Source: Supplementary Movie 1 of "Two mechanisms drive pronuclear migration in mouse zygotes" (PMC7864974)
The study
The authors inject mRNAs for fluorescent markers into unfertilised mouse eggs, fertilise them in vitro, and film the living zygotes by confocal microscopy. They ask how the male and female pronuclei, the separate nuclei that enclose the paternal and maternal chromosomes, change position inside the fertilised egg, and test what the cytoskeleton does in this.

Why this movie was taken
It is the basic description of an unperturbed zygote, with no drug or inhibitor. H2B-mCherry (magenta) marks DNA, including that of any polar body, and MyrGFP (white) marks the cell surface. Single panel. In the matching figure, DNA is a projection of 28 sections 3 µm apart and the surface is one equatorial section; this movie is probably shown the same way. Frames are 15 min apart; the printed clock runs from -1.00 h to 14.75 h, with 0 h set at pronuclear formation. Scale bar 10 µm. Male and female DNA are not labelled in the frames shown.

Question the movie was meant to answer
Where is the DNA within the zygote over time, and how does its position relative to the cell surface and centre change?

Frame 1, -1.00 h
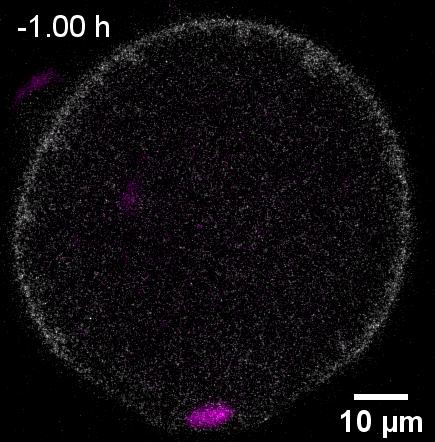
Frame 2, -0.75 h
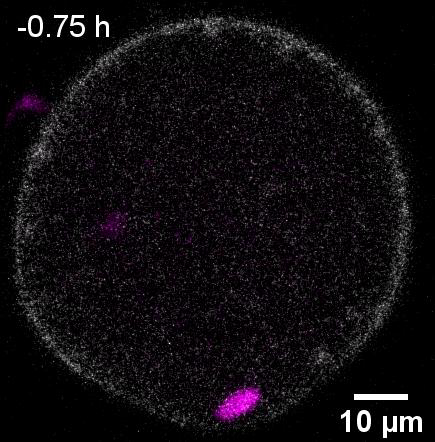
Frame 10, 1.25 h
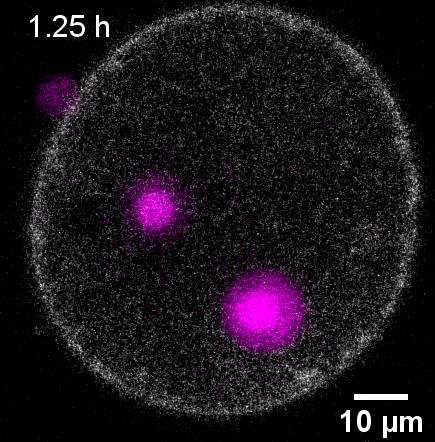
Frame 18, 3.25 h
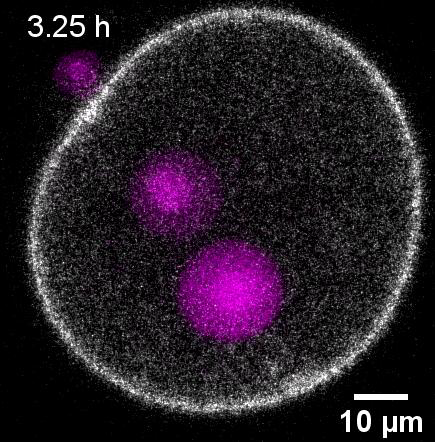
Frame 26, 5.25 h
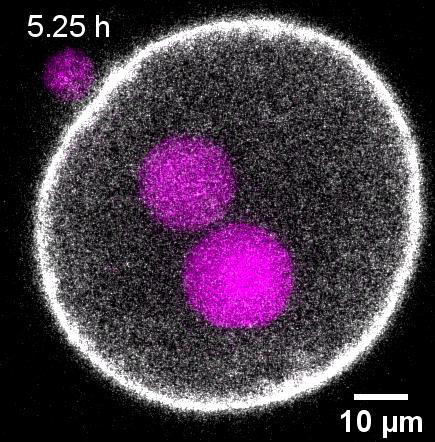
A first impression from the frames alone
The male pronucleus takes its largest inward step after the cone has already flattened. The notes measure about 4 µm of male movement while the bulge flattens (0 to 0.25 h). About 8 µm more follows by 0.50 h, when the surface is already smooth, and then travel slows more than tenfold. Simple cortical recoil should move the nucleus most while the bulge collapses. The delay suggests a second force, such as actin growing behind the nucleus, or loss of a tether that held it to the cortex until its envelope formed. Neither force is labelled here, and 15 min sampling could merge two continuous phases.

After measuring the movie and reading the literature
Sperm nucleus launches inward as its bulge vanishes
In a fertilised mouse egg the sperm-derived nucleus moves a little while most of its surface bulge flattens and makes its biggest jump as the last of the bulge goes; the source paper already describes this two-step launch and attributes the jump to actin assembly behind the nucleus.

In a newly fertilised mouse egg the sperm chromatin sits in a surface bulge, the fertilisation cone, and becomes the male pronucleus there. The reader saw its largest inward step come after the bulge had flattened, and proposed a second force.

The order holds in this zygote, the wording less so. The pronucleus moved in by 3.7 µm from 0 to 0.25 h, 7.2 µm by 0.5 h, then 1.9 and 0.9 µm. The cone fell from 4.0 to 1.0 µm in the first interval and to 0.3 µm in the second, so about a quarter was left when the big step began. The gap between surface and nuclear edge rose from 1.3 to 7.3 µm in that step: this is when the nucleus leaves the surface. Steady nuclear angle and agreement with the paper's 3D mean, 10.9 against 11.4 µm, argue against tilt.

Counts narrow the claim. In uninhibited zygotes with a visible cone, the largest step follows most flattening in 3 of 5 and complete flattening in 1 of 5. In Movie 6 it falls in the same 3 min as the final collapse, and in Movie 2 DMSO the two cannot be separated. Both fast movies show one acceleration with no pause. So delay alone, as sampled here, is weak evidence for a second force. Stronger is that the nucleus separates from the surface: in Movie 6 the gap opens by 2.2, 3.6 and 1.8 µm per 3 min between 6 and 15 min as the Spire2 ring closes behind it, which recoil of the surface alone would not give. One dominant-negative Rab11a zygote shows a weak, late step.

The cause is not tested in these pixels, but it is in the paper. It calls the fast phase 'a two-step process', flattening and then launching as Spire2 and Formin-2 gather behind the pronucleus, and draws it in Figs 4b and 10. Blocking Spire/Formin-2 (Fig. 6) and laser cuts behind but not in front of the nucleus (Fig. 5) slow it; a female pronucleus forced to the surface launches likewise. The reader's first suggestion, actin growing behind the nucleus, is that published mechanism. Fig. 1c pools the first 30 min, so the split in this zygote is an unplotted detail.

A timed tether is not excluded but nothing needs it. Searches found no closer independent report. The finding is real in outline and is the central claim of its source.

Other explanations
(1) Cone recoil alone, about 6%. For: Movie 6 peaks during the final collapse; 1 µm of cone remained at 0.25 h in Movie 1; Movie 2 DMSO does both in one interval. Against: recoil moves surface and nucleus together, yet the surface-to-nucleus gap opens by 6-7 µm or more; Movie 5 peaks after collapse; the paper's FH2 and laser tests.
(2) Release of a cortical tether as sole cause, about 3%. For: contact until 0.25 h, then abrupt detachment; S25N nuclei keep contact twice as long. Against: release needs a driving force, and cutting behind slows the nucleus. It may be part of the launch; not measured.
(3) Egg tilt or drift, about 2%. For: the zygote rolls before 0 h and the polar body drifts. Against: steady nuclear angle, surface-referenced gap, agreement with 3D mean.
(4) Nuclear swelling against the cortex as main cause, about 1%. For: radius is growing. Against: 1.4 of 7.2 µm.

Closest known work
PMC7864974 (the source, opened): same movie, same two-step order, same actin push. What is left as new: only the 15 min split for this one zygote and the timing detail in Movies 5 and 6, not a new phenomenon. PMC4725770 (opened, passages): pronuclear centring over 12-15 h by actin/Myosin-Vb, denser actin mesh between pronuclei and cortex; no cone or launch in passages read. PMC7072840 (opened by keyword): microtubule review, nothing relevant returned. PMC2746308 (search abstract only, not opened): sperm chromatin induces a cortical cone.

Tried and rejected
First outline was too loose and its circle-based cone height was confounded by egg ellipticity; replaced by a 40%-of-rim outline and centre-minus-shoulder height, which reads 4.0 µm on the visible cone and about 0 on flat frames. My earlier statement that Movie 6's surface was nearly still from 6 to 12 min is withdrawn: the edge position was steady but local curvature collapses at 9-12 min. The curvature measure saturates while the cone is wider than its window (low before 3 min in Movie 6, before 6 min in Movie 5), so early values are not used. Spire2 bright-length threshold failed as a ring measure. Movie 5 raw steps include lateral drift; only gap used. Movie 3 control tracker jumps to the polar body from 1.5 h; those rows dropped. Movie 6 clips the nucleus from 24 min; not used.

